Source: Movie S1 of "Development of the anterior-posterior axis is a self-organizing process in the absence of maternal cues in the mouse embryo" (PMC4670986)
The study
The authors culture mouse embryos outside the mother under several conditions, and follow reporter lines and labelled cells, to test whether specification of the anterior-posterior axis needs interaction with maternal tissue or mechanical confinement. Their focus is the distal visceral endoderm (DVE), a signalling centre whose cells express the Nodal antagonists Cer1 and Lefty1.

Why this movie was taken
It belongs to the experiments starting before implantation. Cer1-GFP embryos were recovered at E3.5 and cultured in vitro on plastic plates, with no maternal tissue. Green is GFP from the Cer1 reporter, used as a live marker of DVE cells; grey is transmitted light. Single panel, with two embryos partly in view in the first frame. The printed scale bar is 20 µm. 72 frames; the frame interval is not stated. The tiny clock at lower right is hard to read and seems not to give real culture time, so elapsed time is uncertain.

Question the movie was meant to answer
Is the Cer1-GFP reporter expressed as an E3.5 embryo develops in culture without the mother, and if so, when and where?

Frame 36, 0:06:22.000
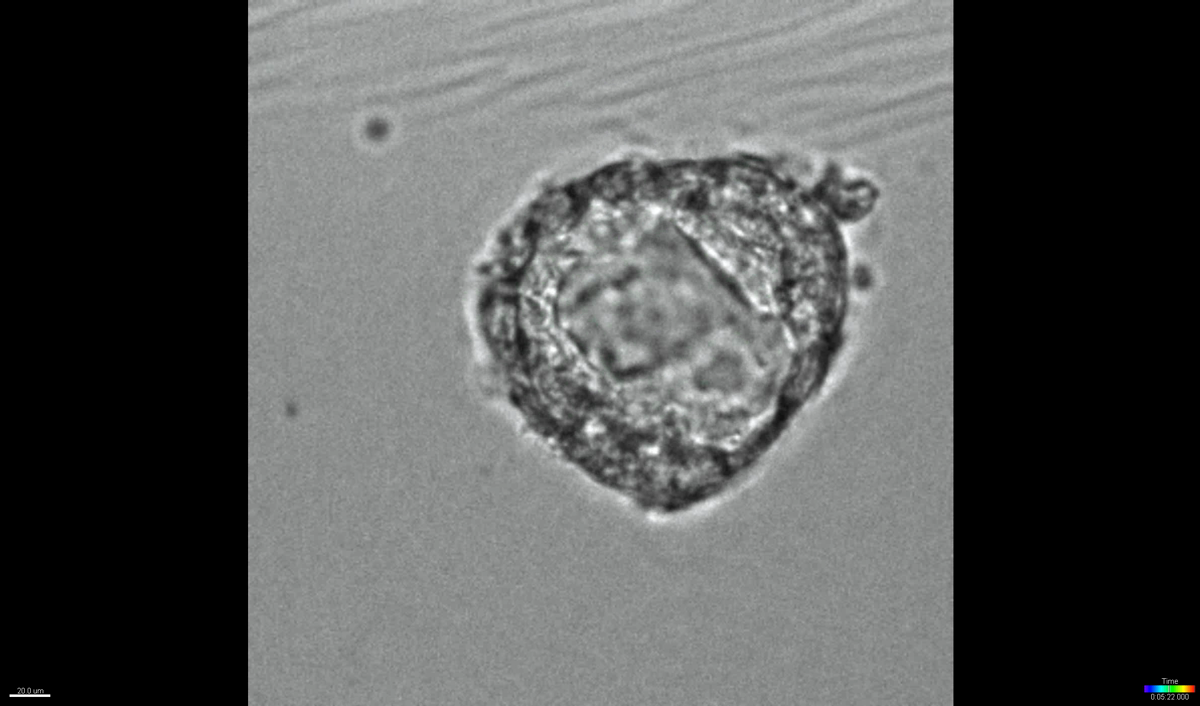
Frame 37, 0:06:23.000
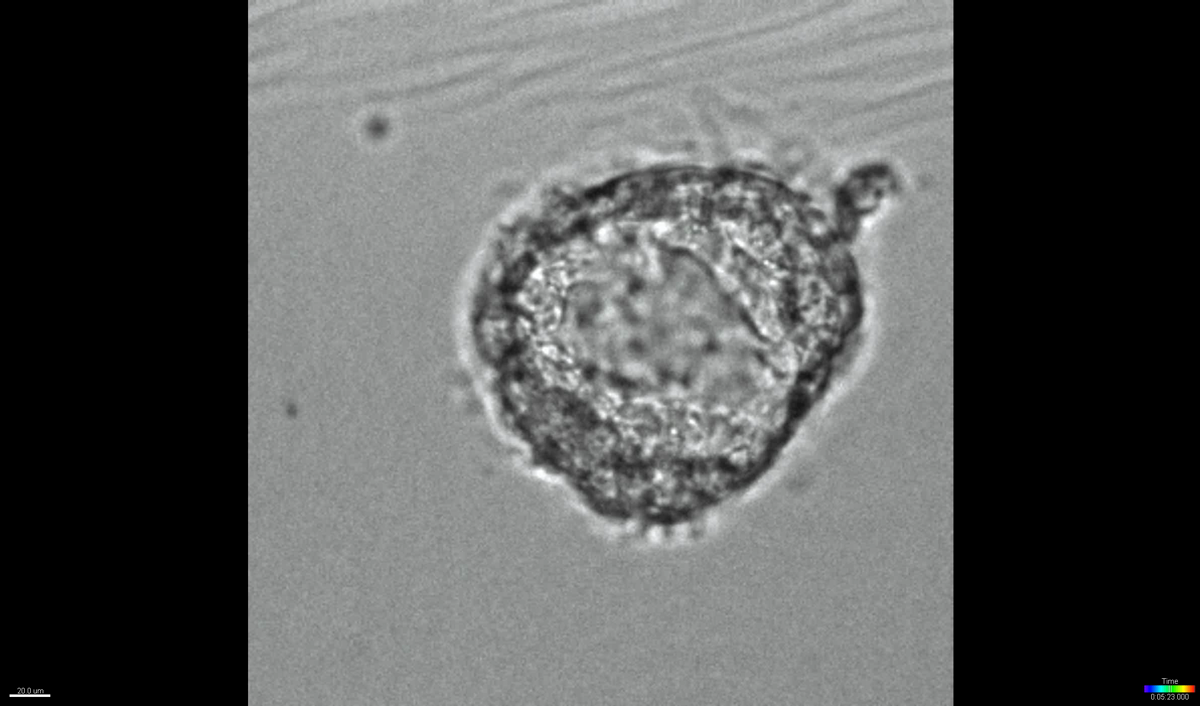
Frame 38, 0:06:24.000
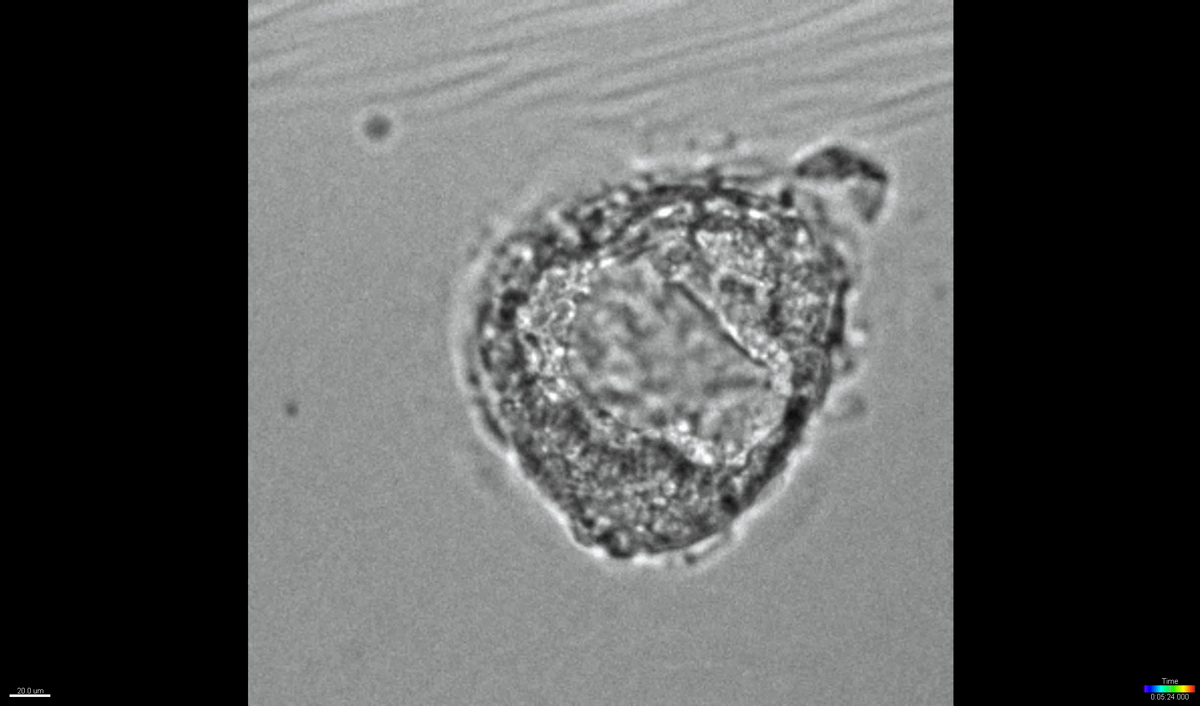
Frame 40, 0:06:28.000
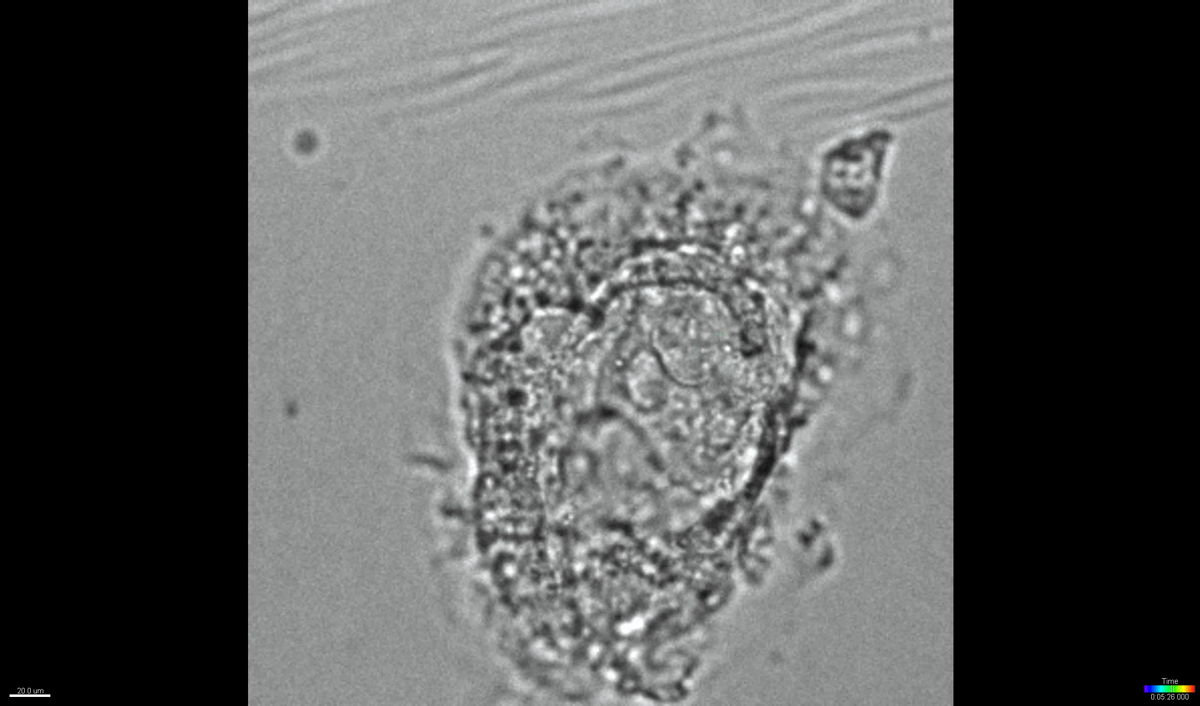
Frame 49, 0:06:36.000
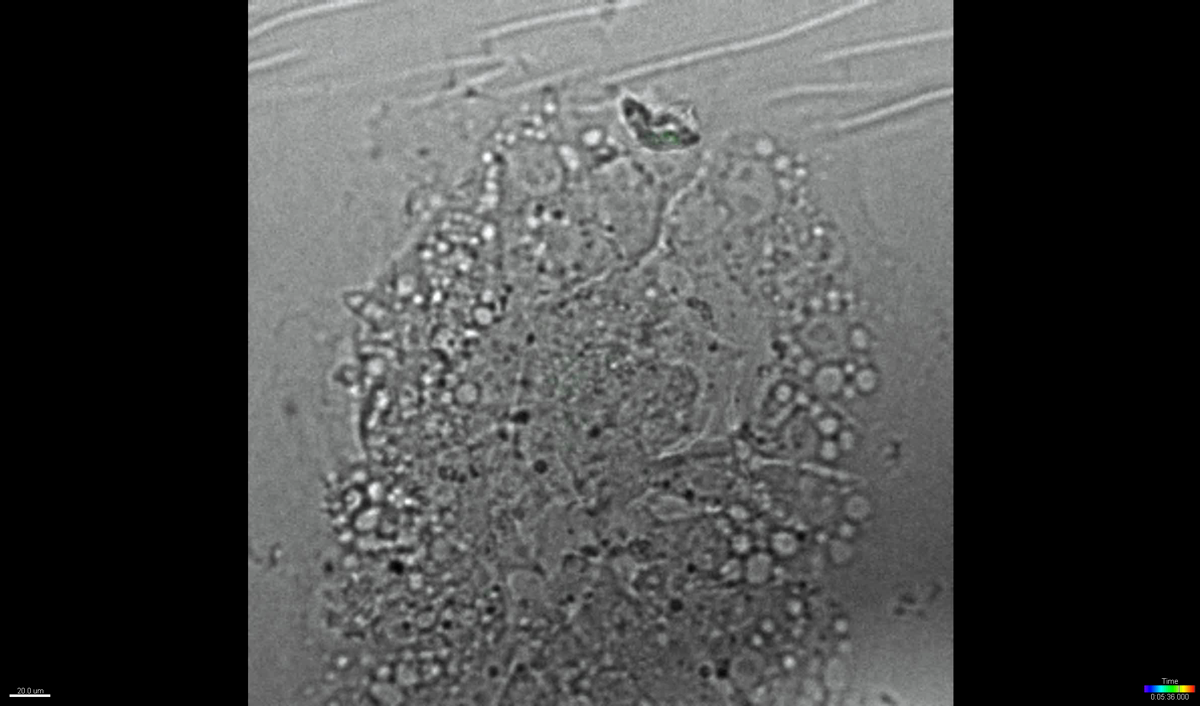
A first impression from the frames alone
Late Cer1-GFP appears on the side of the mass that had faced the cavity, a distal-like position. Seen: in frames 36-40 the inner cell mass sits against one wall and its border faces the cavity and the advancing trophoblast lobe. The embryo then spreads in place, with the plate scratches as a fixed reference. In frames 51-53 the first clear GFP patch lies off-centre in the mass, toward that former cavity side. Known: in the normal egg cylinder the DVE forms at the tip that grew into the blastocoel. Inference: embryonic-abembryonic geometry may still predict where Cer1 comes on in a flattened outgrowth without maternal tissue. The notes call the axis unproven and do not use this reference.

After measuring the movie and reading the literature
Early signalling cells appear near former cavity side
In the one cultured mouse embryo where it could be checked, cells that first switched on an axis-signalling gene lay very roughly on the side of the inner mass that had faced the fluid cavity, but whether the old geometry set that position is untested.

The claim needs three tests. Tracking the mass through the collapse of the cavity was tried and failed. Repeating the measurement in other embryos could not be done, because neither other movie opened has a readable cavity before onset. A marker for cell type is not available. What follows is 1 of 1 testable embryo.

Before the embryo spreads, its inner cell mass lies at upper right and the cavity at lower left. The border faces about 131 degrees in image terms. There is a splice between frames 35 and 36, after which the plate scratches hold within about 10 pixels from frame 38 to 62. Published panels of this embryo give half an hour per frame.

The first Cer1-GFP patch is faint in frame 48, about 24 hours in, and clear by 51-53. With an outline drawn in each frame, its bearing is within 45 degrees of the former cavity direction in 6 of 9 frames; frame 50 and frames 59 and 62 are outside. With a centre fixed from a frame lacking the patch, 13 or 14 of 14 frames are within 45 degrees, but between 1 and 12 of 14 are within 30, depending on the frame used. I had described a later swing of the patch. The fixed centres show none, so that swing is a product of the moving outline and I withdraw it. A loose statement stands: the patch is on the side that had faced the cavity.

The cause is untested. Neighbouring frames barely correlate while the cavity collapses, my rotation measure broke in its own control at 24 degrees, and two weak matches suggested turns of 20 and 40 degrees. The tissue is flat and optical planes are 8 micrometres apart. A random bearing would fall within 45 degrees a quarter of the time. The first GFP in Movie S2 lies away from the trophoblast bulk, which if anything speaks against a rule.

A rough alignment is also what known biology would give. Primitive endoderm lines the cavity, and Cer1 and Lefty1 are already unevenly expressed in it before implantation. A later Lefty1 study found early precursor positions apparently random. That these GFP cells belong to this layer is inferred.

The source paper, now read whole, marks this patch with an arrowhead and says the cells consolidate at the distal tip, and it classes final positions. It does not relate onset to the former cavity. What is left as new is one imprecise bearing. A useful test would follow nuclei in three dimensions in many embryos.

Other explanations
1. Chance alignment in one embryo picked after the fact, about 35%. For: a random bearing lies within 45 deg of an axis 25% of the time and within 30 deg 17% (arithmetic); n = 1; centre-dependent angles; Movie S2; Fig S4D-E classes 8.6% of hanging-drop egg cylinders as random Cer1. Against: all choices of centre put frames 51-55 within about 36 deg of the axis, though these are not independent.
2. Projection or focus, about 10%: z planes every 8 um, flattened tissue, and GFP above or below the shown plane may be missed. For: texture changes through frames 39-47. Against: steady growth of the patch.
3. The mass turned or was recast between frames 40 and 48, so the side carries no memory, about 10%. For: tracking fails and two weak best matches are at 20 and 40 deg. Against: the cavity remnant stays at lower left in 41-45 and a clear gap stays on the right to about frame 55, but those mark trophoblast, not the inner mass.
Noise or leftover cavity glow is rejected for frames 51 on: the diffuse green of frames 6-31 is gone by 34, and Fig S1A shows late signal in the GFP channel alone.

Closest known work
Nearest: PMC4670986 (source, opened whole): same embryo, onset and consolidation at the distal tip; no cavity direction measured. PMC1978209 (opened at passages): primitive endoderm lines the blastocoel; Hhex, Cerl and Lefty1 already in E4.5 primitive endoderm; in vivo, not outgrowths. PMC4216468 (review, opened at passages): Lefty1 and Cer1 tilted in blastocyst primitive endoderm and fated to the asymmetric domain. PMC5686177 (opened at passages): early Lefty1 precursor positions appear random, no fixed prepattern before the blastocyst stage. PMC3353121: tried, not openable. PMC3991392 (keyword passages), PMC4216461 and PMC10476174: nothing on onset side found. Left as new: only a loose bearing in one flattened embryo.

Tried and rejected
My earlier statement that the glow swings round within hours: with centres fixed from frames without a GFP patch the bearing stays at 136-181 deg, so the swing comes from the moving hand-drawn centre and is withdrawn as a finding. My earlier axis of 144 deg: replaced by the measured 131. Flow and rigid matching to exclude rotation: failed; a first script returned nothing. Drift from the lower-left blank region: locked to a camera-fixed speck, replaced by scratches. Movie S2 as repeat: cavity unreadable, 80 of 119 sampled neighbours near-duplicate. Movie S4 not opened: no Cer1 reporter.

